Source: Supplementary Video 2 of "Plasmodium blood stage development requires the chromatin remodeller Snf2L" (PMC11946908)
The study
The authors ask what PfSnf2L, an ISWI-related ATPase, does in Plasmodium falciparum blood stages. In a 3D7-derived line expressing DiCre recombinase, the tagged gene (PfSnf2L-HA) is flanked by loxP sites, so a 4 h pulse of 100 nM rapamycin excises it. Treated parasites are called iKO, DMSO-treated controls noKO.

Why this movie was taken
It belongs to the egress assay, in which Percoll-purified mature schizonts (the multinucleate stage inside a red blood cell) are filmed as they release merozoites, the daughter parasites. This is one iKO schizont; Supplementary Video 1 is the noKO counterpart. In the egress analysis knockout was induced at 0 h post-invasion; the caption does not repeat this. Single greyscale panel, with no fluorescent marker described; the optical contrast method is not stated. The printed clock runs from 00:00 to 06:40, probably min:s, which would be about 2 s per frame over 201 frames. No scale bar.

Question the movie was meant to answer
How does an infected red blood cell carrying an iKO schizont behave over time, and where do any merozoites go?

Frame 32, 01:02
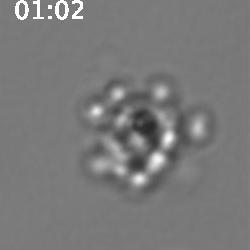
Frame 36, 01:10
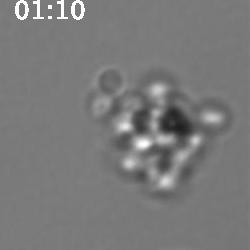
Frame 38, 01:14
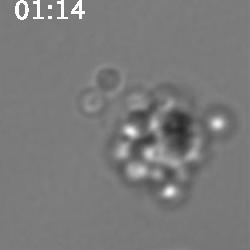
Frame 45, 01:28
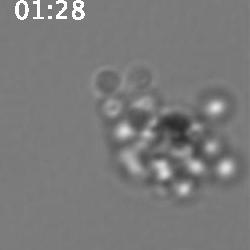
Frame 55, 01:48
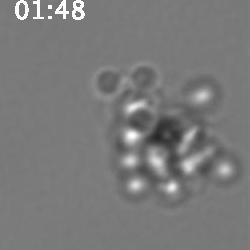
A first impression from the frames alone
Abrupt rupture is uncoupled from dispersal: separable iKO merozoites stay grouped for over five minutes. Seen: the closed outline is lost between 00:58 and 01:02, many compact bodies separate, yet at 06:40 discs and bright bodies still ring a crowded core. My notes record that the noKO counterpart spread to its field edges within about half a minute. Inference: freely diffusing micrometre-sized bodies should spread far more in five minutes, so something confines even the ones still moving. This places the iKO phenotype after host-membrane failure: low expulsion force, sticky merozoite surfaces, or uncleared vacuole membrane. Known: loss of the phospholipase LCAT also leaves clumped merozoites after rupture. Each cause predicts a different set of late genes mis-timed without PfSnf2L. One cell of each genotype cannot assign the cause.

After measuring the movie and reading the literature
Parasites lacking PfSnf2L stay clumped after egress
In the one filmed cell whose parasites lack PfSnf2L, the red blood cell bursts but most of the daughter parasites stay beside its remains instead of scattering, which is the egress defect the paper itself counts and reports.

What holds the merozoites together cannot be tested here: the movie has no membrane label, flow or shaking, and there is one cell of each genotype. What can be checked is whether they stay together, and in this one knockout cell they do.

The schizont lacking PfSnf2L has a whole outline at 00:58 and none at 01:02. Distinct merozoites appear, yet most remain beside the dark residual body until 06:40. Group radius is 1.26 times its starting value 30 s after rupture and 1.39 at the end. The one control cell reaches 1.95 by 30 s, an underestimate because merozoites leave its field. Hull area at 30 s is 1.7 against 4.3 times the start, and the difference holds at three thresholds. No frames are duplicated.

Several measurements trim the interpretation. Settled merozoites barely move in either cell (four knockout and five control discs), and the control's spread is also flat after about 30 s. So failure to keep spreading does not show confinement of those on the glass. The knockout group slowly grows, its hull from 1.6 to 2.1 times between 2 min and the end. One body appears to leave around 04:18-04:32.

The source paper already reports the phenotype. Merozoites were scored 15 s after egress. In Extended Data Fig. 4d, read by eye, about 47% of 96 knockout schizonts are clustered against about 6% of 52 controls, while the share that never egresses does not differ significantly. That is the proposed uncoupling. Panel h repeats it: 26 of 31 against 4 of 28. There the red-cell ghost fully overlaps the merozoites in 18 of 31 knockout and 4 of 28 control cells. This favours weak expulsion with retention on the ghost, which I put at 60%. It is not proof: the ghost also touches or overlaps merozoites in 18 of 28 controls, and overlap may follow from poor dispersal.

The authors suggest reduced exported proteins as the cause. The expression figure I opened does not show the egress genes named by the first reader, so no gene can be assigned. Loss of LCAT leaves clumped merozoites after apparently normal rupture, and loss of SERA5 leaves clusters that disperse over minutes. An uncleared vacuole membrane therefore remains possible.

What is left beyond the paper is the duration past 40 s and one apparent late escape, in one cell, with a close precedent in SERA5. The finding is real but ordinary: it is the paper's stated result.

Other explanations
1. Vacuole membrane incompletely opened or cleared, as suggested by LCAT and SERA5 loss (about 35% as a contributor). For: both mutants rupture and then disperse poorly. Against: no evidence in this movie either way; LCAT loss delays the sequence and SERA5 loss makes rupture premature, timing this clip cannot test. Needs a vacuole-membrane label. 
2. Merozoites sticking to one another (about 15%). For: crowded core to the end. Against: rim bodies separate singly and one appears to leave. Needs flow or shaking. 
3. Coverslip adhesion alone (under 10% as sole cause). For: settled discs are static in both movies. Against: noKO radius was already 1.95x at +30 s against 1.26x. It does explain part of the late persistence. 
4. Cell-to-cell variation or a selected example (under 5%). For: 4 of 28 noKO cells cluster and 5 of 31 iKO cells egress normally. Against: the group counts differ strongly. 
5. Slower development of iKO parasites giving immature egress (about 10%). For: iKO is slightly behind at +45 h in Extended Data Fig. 6b. Against: nuclear number does not differ and the text says segmentation and organelles are unaffected. 
6. Focus, drift or splicing artefact (under 2%): checks.

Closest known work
PMC11946908 (source, opened): nearest; same phenotype, this very movie, counted. Left as new: only the duration in one cell and one apparent late escape. 
PMC10325081 (LCAT, opened): same, rupture appears normal and merozoites remain clumped; differs, single vacuolar enzyme, delayed steps, growth defect rescued by shaking. 
PMC5500368 (SERA5, opened): same, clusters after rupture dispersing over several minutes, with host-membrane fragments attached; differs, premature rupture, other gene. This already covers persistence over minutes with gradual escape. 
PMC4608996 (MSP1, opened): severe egress defect when surface MSP1 is lost; word search for clustering found no match. 
The EPF study (source reference 37) was searched for and not found; known only through the source paper.

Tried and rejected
Disc tracking with wrong start points failed on iKO and a ring template crashed; only a check is used. 'Static discs prove confinement' was rejected because noKO discs are also static. 'Complete confinement' was rejected because one body appears to leave and the hull slowly grows. Ghost contact as a sufficient cause was rejected because most noKO ghosts are also in contact. Merozoites were not counted automatically: the core overlaps and shifts focus. Tests that could not be run: membrane labels, flow or shaking, more iKO movies, and gene-level expression of LCAT, SUB1, SERA6, MSP1 or perforins.

